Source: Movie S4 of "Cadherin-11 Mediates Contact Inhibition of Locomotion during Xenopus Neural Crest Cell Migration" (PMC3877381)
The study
The authors transplant labelled cranial neural crest (CNC) cells into Xenopus laevis embryos, film them in the living embryo, and test what the adhesion molecule cadherin-11 and Wnt/PCP signalling do in their migration. CNC cells normally leave the dorsal side of the head and migrate ventrally into the pharyngeal pouches.

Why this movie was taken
It is the Wnt/PCP-blocking condition of the transplant series, which also has wild-type and cadherin-11-altered grafts. The grafted CNC cells overexpress Dsh(DEP+), a Dishevelled construct that blocks Wnt/PCP but not canonical Wnt signalling. GAP43-GFP marks their membranes (green) and H2B-mCherry their nuclei (red). Single panel, lateral view, anterior left, dorsal up. One image every 10 min with a spinning disc confocal, 10x objective, from stage 19 to stage 26; printed clock 06:10 to 14:50 (read as hours:minutes). Scale bar 100 µm.

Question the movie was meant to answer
How do grafted CNC cells with blocked Wnt/PCP signalling move over this period, in which directions, and how far?

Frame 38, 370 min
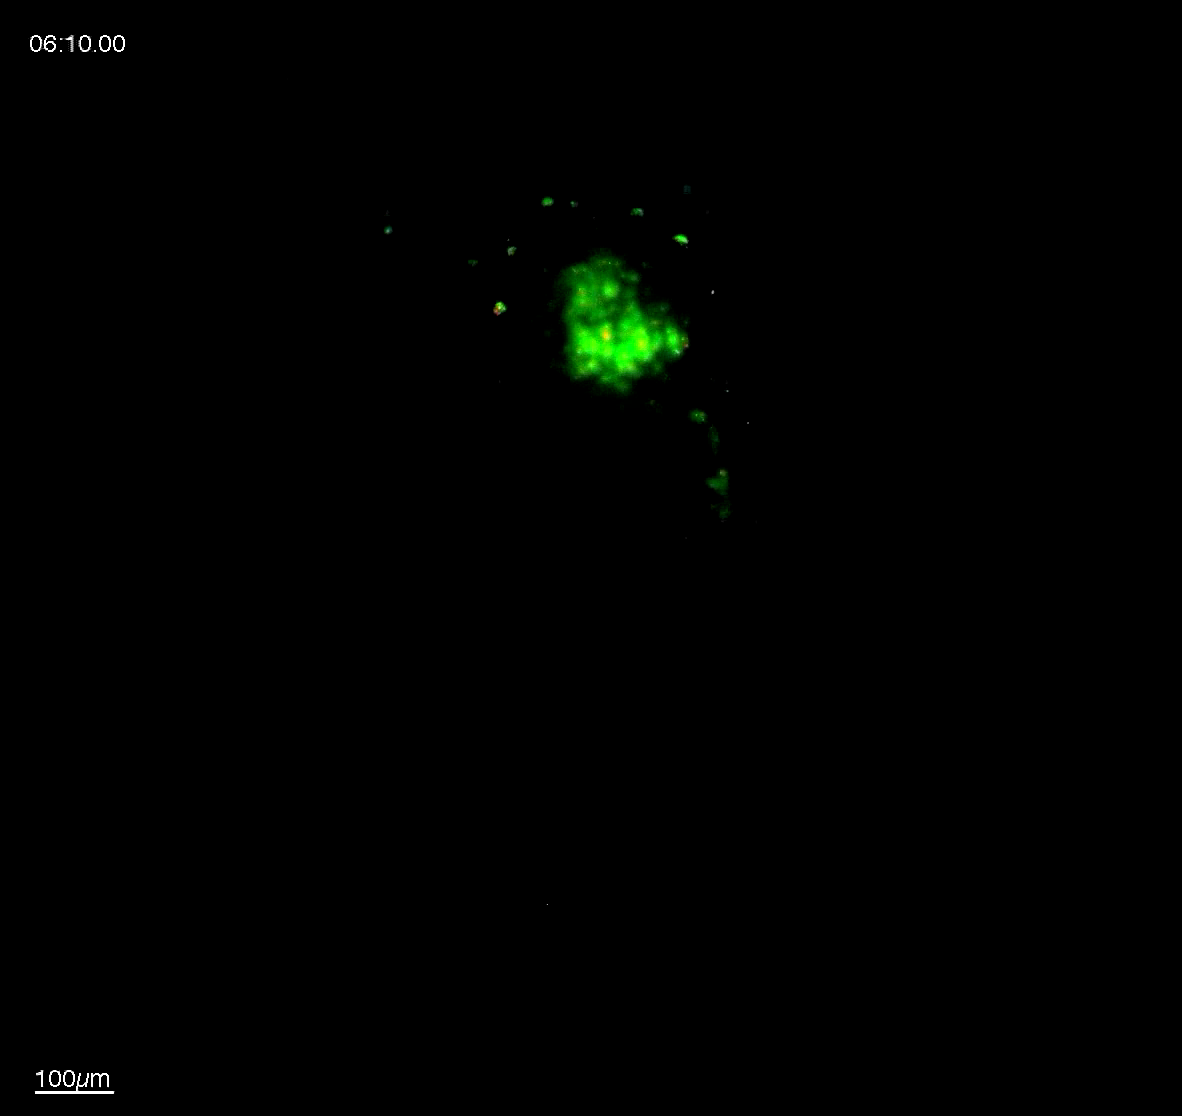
The grafted cranial neural crest sits as a compact mass on the side of the head, roughly 150 µm across, with GAP43-GFP outlining membranes so tightly packed that single cells barely resolve and H2B-mCherry nuclei show only as scattered spots. The unlabelled host surrounds it, so only donor cells are visible.

Normally, crest cells loosen from the dorsal neural folds and move ventrally in streams into the pharyngeal pouches. Other work in Xenopus shows that Wnt/PCP, signalling through Dishevelled, helps polarise them: it is needed for contact inhibition of locomotion, in which touching cells withdraw protrusions from the contact and turn away from each other [PMC4683079, PMC8431534], so protrusions form at the free edge and the group advances. Dsh(DEP+) should remove that cue while sparing canonical Wnt signalling, so the test is whether cells still leave, and whether they keep a ventral direction.

The clock puts this scene about six hours into a recording that began at stage 19, so the embryo is probably already some way past that stage. Even so, most of the graft is cohesive, with a short posterior bulge and no ventral stream leaving its lower edge. A few dim cells or fragments lie in a broken line posterior and ventral to it; they may be early emigrants or cells shed at grafting. The isolated bright bodies dorsal and anterior are probably stray or dying donor cells. One frame cannot show movement.

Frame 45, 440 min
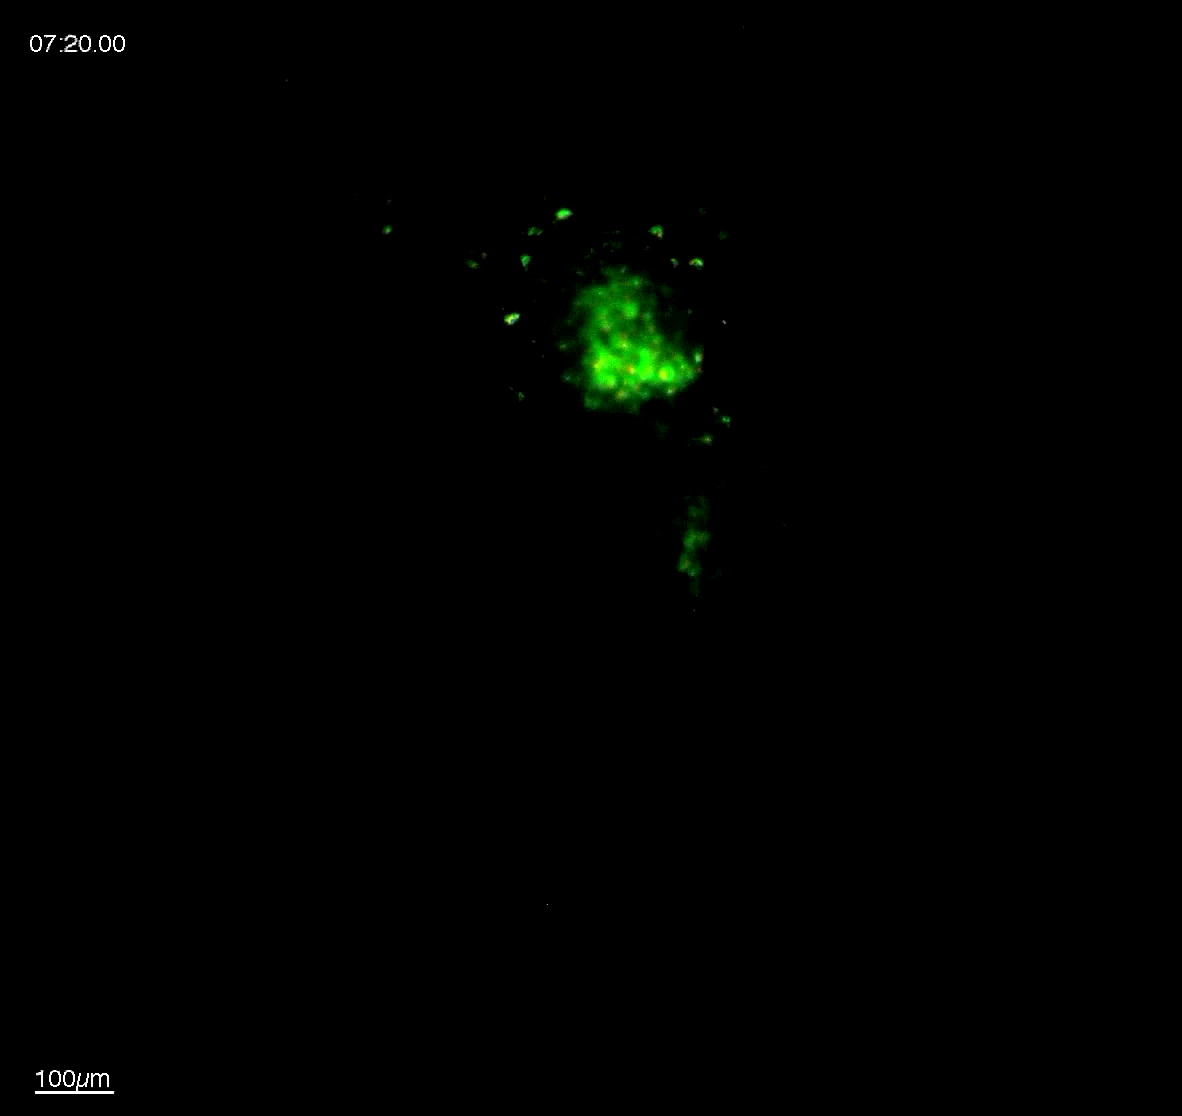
A small group of donor cells is moving ventrally and anteriorly while most of the graft stays behind. The faint line of cells posterior and ventral to the graft barely moved for the first half hour. It then advanced, and its brightest part ended about 90–100 µm farther ventral and 40 µm farther anterior by 440 min, opening a gap behind it. Its coherent advance makes these more likely to be live emigrants than cells shed at grafting. Displacement of underlying host tissue could also contribute.

The main mass still holds together, with its posterior bulge and no stream leaving its ventral edge. Its shift of about 30 µm, ventral and posterior, is shared by many of the stray bodies around it, so embryo growth or turning probably carried it. Against that shared shift, the strand gained roughly 70 µm ventrally and 55 µm anteriorly, at a peak of about 1.5 µm/min ventrally. Dsh(DEP+) has therefore not immobilised every cell or erased ventral direction, perhaps because inhibition is incomplete or other guidance cues remain. In the wild-type graft filmed in the same series, two dense streams already ran ventrally by 140 min and were long by this time, so the lack of a broad stream here fits a PCP block, although one graft of each kind cannot prove it.

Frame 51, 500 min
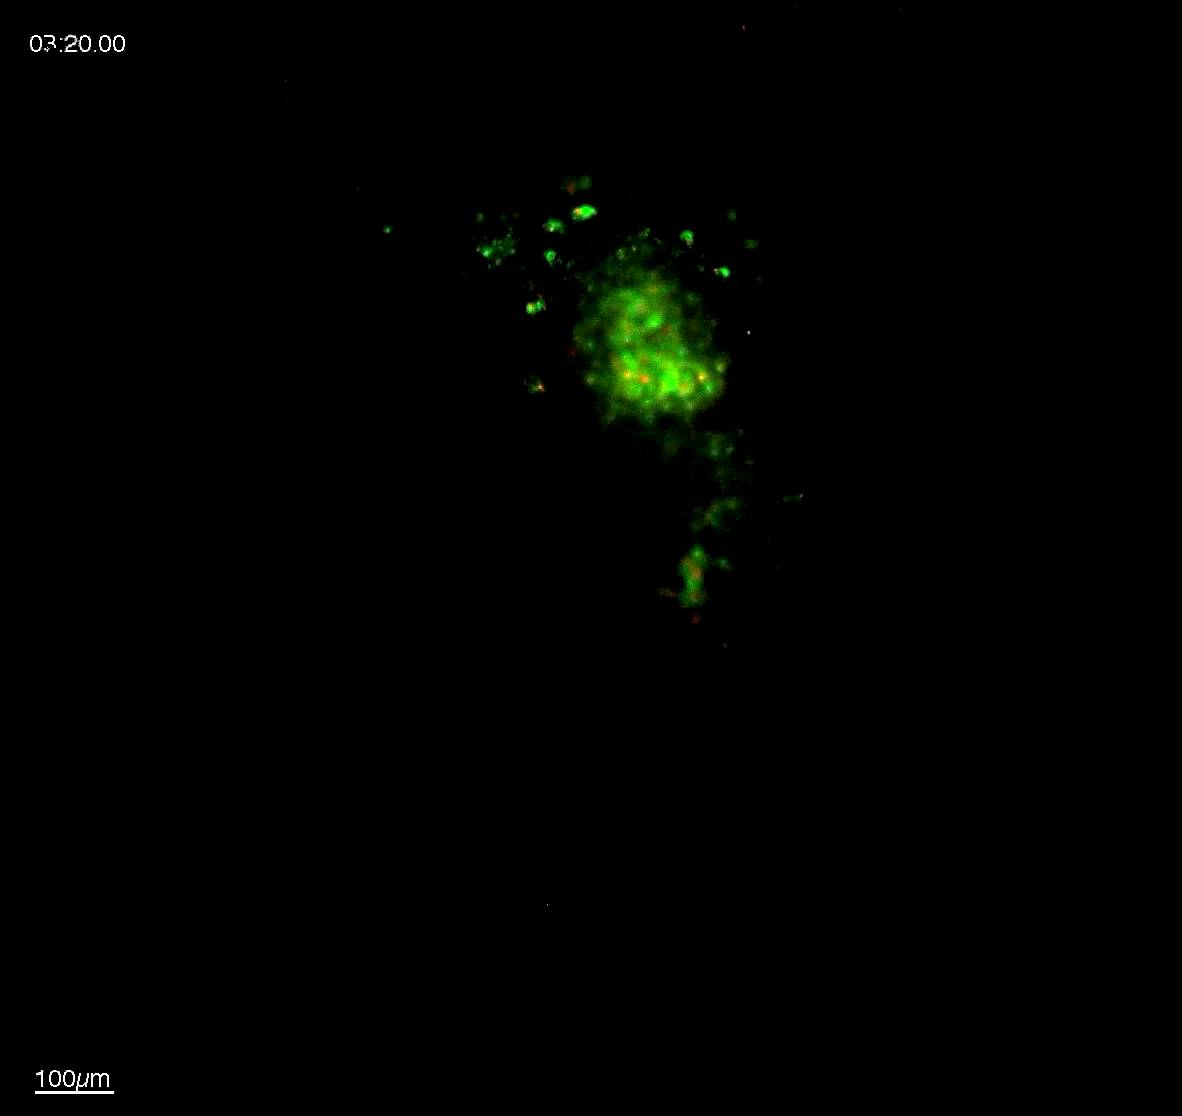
The few ventral emigrants have nearly stalled, and the graft is still not dispersing. The leading end of the strand held its place for about 40 minutes, then gained only 15–20 µm by 500 min, far less than in the previous interval. The strand also shortened from about 120 to 70–80 µm, probably as rear cells caught up, though some may have dimmed or left focus.

The main mass and nearby stray bodies shifted posteriorly together by about 25–30 µm, again suggesting growth or turning of the host. The strand did not share this shift, so it moved anteriorly relative to the graft.

A faint, broken trail of donor cells now links graft and strand. A small cell group in that gap grew clearer from 490 min, suggesting a few followers, but this frame's brighter signal also reveals cells previously too dim to see. Weak persistence fits a loss of PCP-dependent polarity, but a small group lacking neighbours, or a local tissue barrier, could also slow these cells.

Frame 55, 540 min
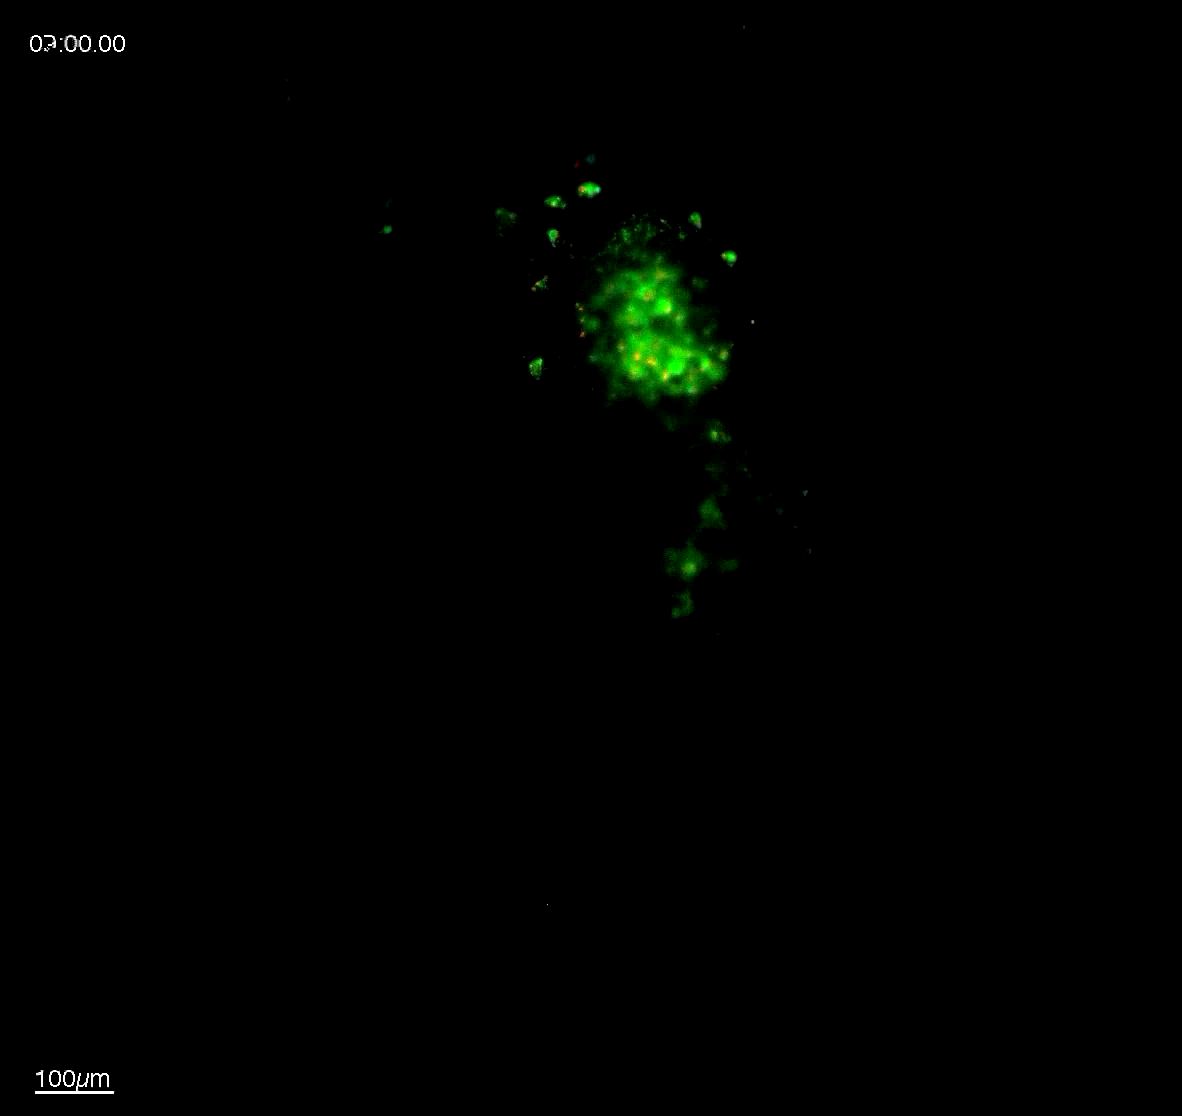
The graft still fails to disperse, and its few emigrants make only slight ventral progress. The main mass and most nearby stray bodies shifted dorsally together by roughly 15–30 µm, so host growth or turning probably carried them. No new broad stream leaves the graft's ventral edge.

The small donor cell just below the graft moved dorsally with it, so it is not clearly migrating. The group farther down the trail stayed nearly in place while the graft receded, stretching the gap between them. The strand's leading end gained about 15 µm by 520 min and then held. Relative to the graft, its front is some 35–40 µm farther ventral, but much of that reflects the graft's shift, and uneven host growth could contribute.

The strand is also looser, with a leading piece now separate from the brighter cells behind, so its earlier shortening was not lasting compaction. Dsh(DEP+) cells can evidently separate; their weak advance fits poorly sustained polarity, though a local tissue barrier remains possible.

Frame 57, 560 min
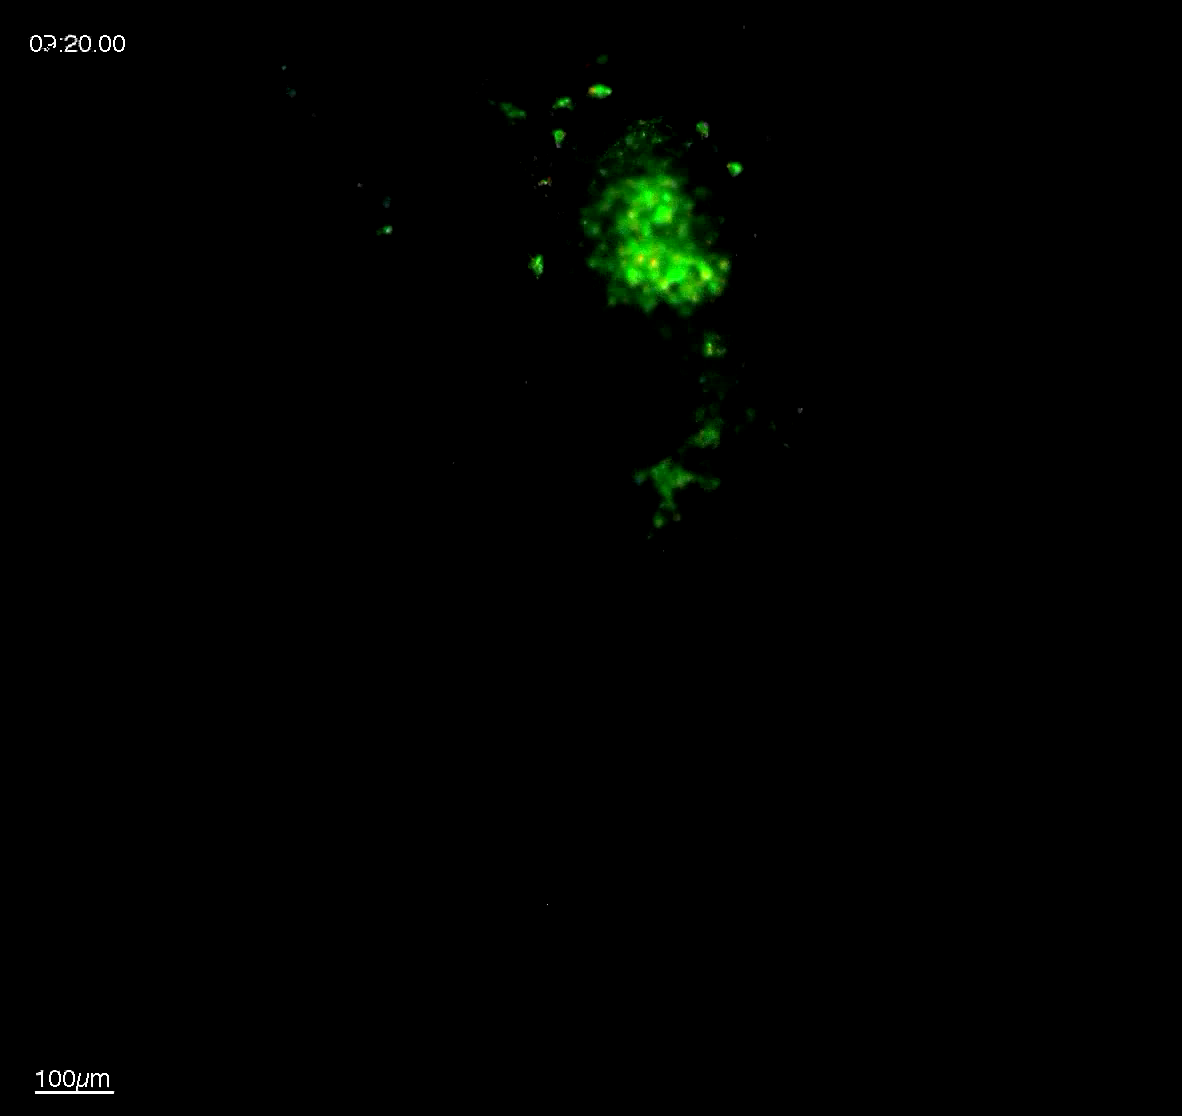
The Dsh(DEP+) graft is still not dispersing, while its few emigrants shift slightly anteriorly and spread. The graft, most stray bodies and the cell just below it all moved dorsally by about 110–130 µm in 20 minutes. Such a fast, shared shift is probably the whole embryo moving or turning in its mount, not migration or ordinary growth. One far-anterior body stayed put, so it is probably not embedded in the moving host tissue.

Measured against the graft, the strand's front gained almost no ventral distance but moved about 20–30 µm anteriorly, though embryo rotation could contribute. The trailing group fell some 15 µm farther from the graft and closed on the strand. The leading piece now appears joined to the brighter cells by a thin bridge, and the strand has arms pointing anteriorly, posteriorly and ventrally. These may be protrusions or small cells side by side, and changed focus may reveal some. If they are protrusions, extension in several directions would fit weak PCP-dependent polarity.

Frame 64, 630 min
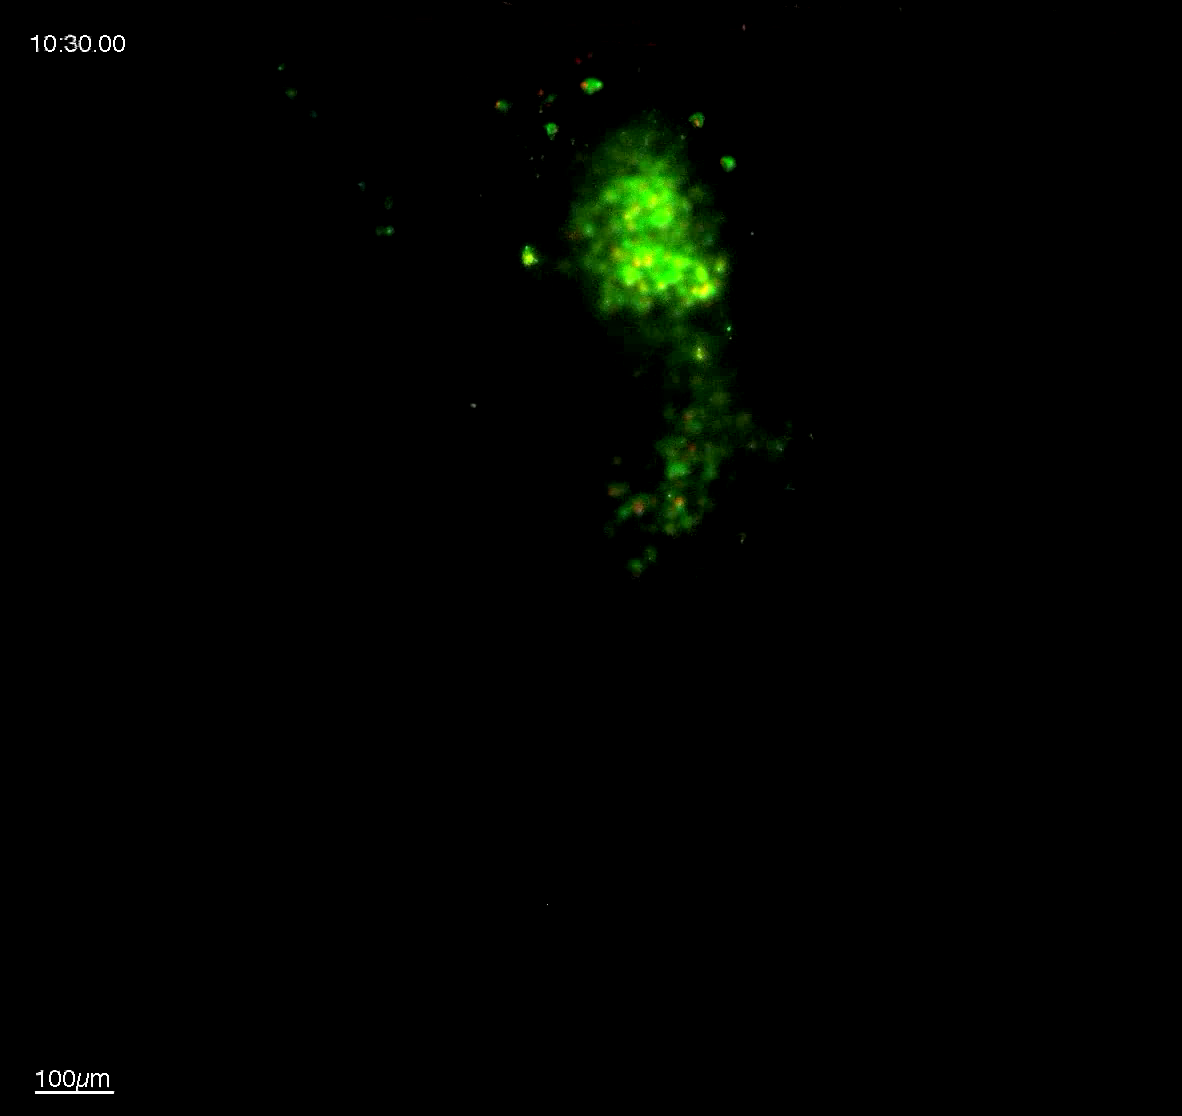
The emigrants resume a slow ventral advance and loosen into separate cells, while the main graft remains a compact mass. With the host nearly still, the body of the strand and the trailing group each move roughly 20–30 µm farther ventrally, with an anterior component, whereas the cell just below the graft hardly leaves it. The foremost detectable small cells end about 40 µm farther ventral than at 560 min, nearly all of it by 600 min. This gain comes in steps, as new small cells appear ahead of others that shift less than 15 µm, so part of it may be cells becoming visible rather than one cell running forward.

By 590–600 min the branched strand has become several distinct pieces, so the arms noted at 560 min were probably at least partly neighbouring cells. H2B-mCherry nuclei now mark several of them, supporting live emigrants rather than fragments.

The denser trail reaching the graft appears only in the last frame. The graft also brightens and blurs there while several stray bodies around its dorsal side dim, so the focus has probably gone deeper and reveals deeper cells rather than a sudden exodus; earlier notes likely undercounted emigrants. Dsh(DEP+) therefore leaves some directed, intermittent movement, perhaps through incomplete inhibition or other guidance cues.

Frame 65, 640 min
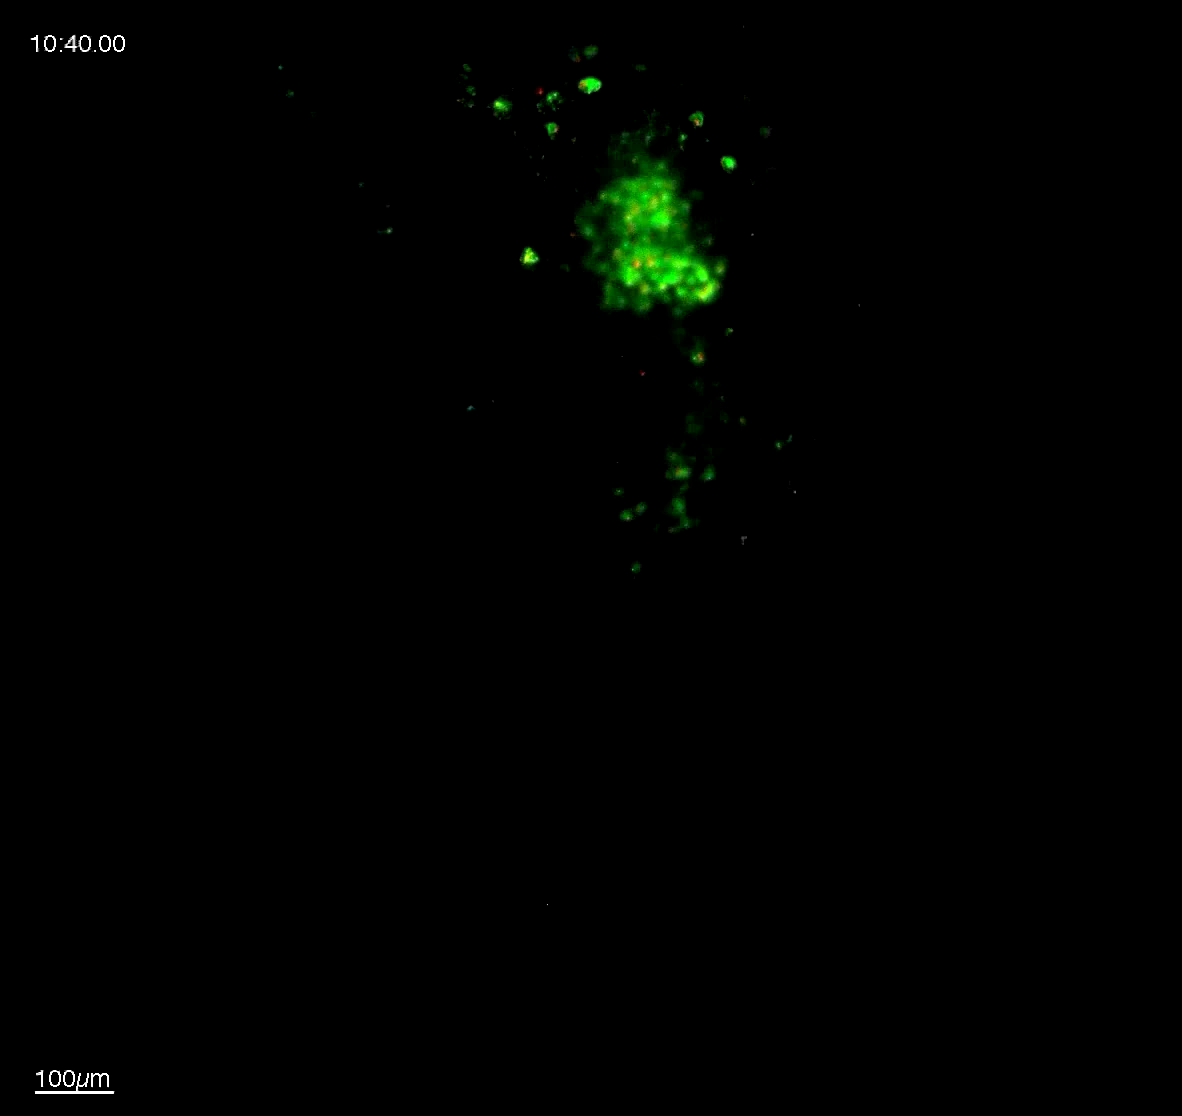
The emigrants make no measurable headway in these 10 minutes, and the Dsh(DEP+) graft stays compact. The leading small cell, the paired cells just behind it and the cell below the graft all hold position to within about 5 µm, so the slowing that followed the advance to 600 min continues.

The dense trail seen at 630 min has faded back to scattered cells, while many stray bodies around the dorsal graft have sharpened and brightened. This is best read as a shift in focus toward the surface, since so many cells could hardly retreat or die in one interval. It supports the earlier reading that the trail held dim or deeper cells. The emigrants therefore probably lie deeper than the stray bodies, as expected for crest moving beneath the ectoderm.

With less out-of-focus haze, the graft's ventral edge shows packed, lobed cells with no broad stream leaving it. Most donor cells thus remain together, though deeper emigrants may be missed here.

